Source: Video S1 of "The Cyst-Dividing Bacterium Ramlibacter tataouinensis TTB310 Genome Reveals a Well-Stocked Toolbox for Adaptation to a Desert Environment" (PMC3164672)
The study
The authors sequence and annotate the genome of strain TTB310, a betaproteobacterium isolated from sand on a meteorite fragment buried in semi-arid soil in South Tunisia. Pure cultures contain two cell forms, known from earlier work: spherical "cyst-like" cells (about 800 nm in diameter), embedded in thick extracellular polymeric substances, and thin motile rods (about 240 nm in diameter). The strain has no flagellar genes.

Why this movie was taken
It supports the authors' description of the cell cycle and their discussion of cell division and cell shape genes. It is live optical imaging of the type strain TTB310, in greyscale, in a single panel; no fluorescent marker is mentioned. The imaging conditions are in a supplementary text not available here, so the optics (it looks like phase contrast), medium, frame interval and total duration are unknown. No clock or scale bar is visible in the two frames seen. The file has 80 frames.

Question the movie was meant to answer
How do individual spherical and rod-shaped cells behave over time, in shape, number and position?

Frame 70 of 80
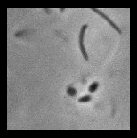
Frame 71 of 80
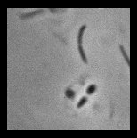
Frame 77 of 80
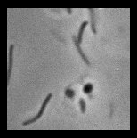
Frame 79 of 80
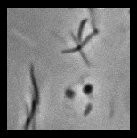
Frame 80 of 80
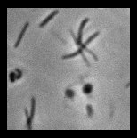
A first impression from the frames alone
Mobile rods collect end-on at a fresh division junction and form a star. After the anchored rod divides, arms accumulate at its junction. Five or so radiate in 79, most persist in 80, another curved arm joins, and several dark spots replace one. A chance crossing should usually resolve in one step, as most earlier ones did. Rosettes held by polar adhesin or pili are known in other bacteria. A sticky or newly exposed pole at the division site would be a specific trigger. The movie ends too soon to show whether the star lasts.

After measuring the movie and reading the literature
Apparent rod star is probably overlapping cells
A star of bacterial rods in the movie's last two frames looks like rods gathering at a fresh division site, but in this single case it is better explained by two sister cells sliding past each other with one or two visiting rods lying across them.

The tests that would settle this, a focal series and frames beyond 80, do not exist. What follows concerns one star, in one movie.

The last frames show dark arms radiating from the place where an anchored rod has just divided: two arms in frames 74-77, three in 78, about five in 79 and six in 80. The star is in the pixels. The question is how many cells make it and where they touch.

Much of it comes from the dividing pair. The paper's caption says the last images show rod-to-rod division. After division the sisters slide past each other. The lower sister's line lengthens from about 29 to 40 pixels, at a rate close to its sister's and to the parent's before division, and its summed darkness stays roughly constant. Two opposite arms are therefore most likely one cell, whose new pole is an arm tip by frames 79-80. The pair alone gives three arms.

Few visitors are needed for the rest. Darkness in the star window rises by about one mobile rod in 78-79 and by one or two in 80; the same sum gave the right count in 3 of 3 known contacts. The left and right arms run together with the total length of a dividing rod. They may be one such rod lying across the sisters, or two rods meeting.

The hub lies about 40-50% along the lower sister, and its spots are as dark as ordinary crossings. Visitors gathered at 1 of 4 fresh junctions, though few rods were near the other three. Similar clusters form away from any visible fresh junction, and one persists as much as the star.

Several measurements go the other way. The upper sister's new pole is within 5-8 pixels of the hub, the frame-78 visitor crosses near the lower sister's new pole, and in frame 80 arm ends may meet at the hub. Independently placed rods would coincide at one point in under 1% of frames, so local crowding or brief adhesion may contribute. The genome encodes type IV pili and a putative adhesin, but nothing here tests them.

The passages read and Figure 1 do not show the star. The nearest known structure, the Phaeobacter rosette, joins cells at stained adhesive poles. The best reading is a crossing of three or four cells taken for a rosette, with contact holding as the main alternative.

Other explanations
1. Brief cell-cell holding at any contact (type IV pili or EPS), about 20%, compatible with crossing. For: clusters recur; star pixels persist 0.49 and 0.41 over 78-80, against mostly below 0.2 for mobile pixels in earlier steps (different dilation and region, so only roughly comparable). Against: the left bundle, at no visible fresh junction, persists equally (0.57, 0.46). Pixel overlap is crude where dark cells are dense. Mechanism untested.
2. Rosette at a sticky new pole, about 7%. For: the upper sister's new pole is near the hub, the frame-78 visitor crosses close to the lower sister's new pole, and ends may meet in 80. Against: 1 of 4 fresh junctions; five frames pass before arrivals; by 79-80 the lower sister's new pole is an outward arm tip and the hub is at its mid-body; one or two newcomers only.
3. Branching or further division of the anchored cells, about 3%. Against: arms and darkness jump in a single frame.
Excluded as cause: repeated frames (smallest difference 5.9 grey levels) and drift (at most 0.3 px over 77-80, up to 0.7 px at 75-76).

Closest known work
Nearest: PMC4641667 (passages opened), Phaeobacter rosettes: individual cells attach by a polysaccharide-bearing pole, not by division, shown by lectin at every rosette centre. Same star outline; here the hub lies on one cell's mid-body and no stain exists.
PMC3164672 (passages, Figures 1-2 opened): same movie; rod-rod division and proposed pili-based gliding; star not mentioned.
PMC6848086 (passages opened; figures not seen): same strain; red light increases rod division; 'complex network development' on agar; no rosettes in the passages returned.
PMC4018554 (passages opened): Agrobacterium polar adhesin and rosettes.
PMC4565587 (passages opened): pilus-driven clustering of Neisseria, a known kind for rival 1.
Searches 8, 9, 14-16 and 21 showed no report of Ramlibacter stars. Left as new: one unreported, two-frame configuration, with no mechanism shown.

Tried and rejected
Frame repetition and drift: rejected. Four or five newcomers: rejected by the darkness sum, checked on 3 of 3 known cases. Up-left arm as a third cell: unlikely, since the line grows about as fast as sister and parent, though it is faint in 80. Recruitment at fresh junctions in general: 1 of 4, with few rods near the earlier ones. Independent random placement: improbable in a simple simulation that ignores crowding and choice of site after the event. Persistence as a sign of a special site: rejected, as the left bundle persists equally. The earlier zero count of mobile pixels at the site in frames 70-77 is dropped, because the static mask hides part of that area. Depth could not be measured.

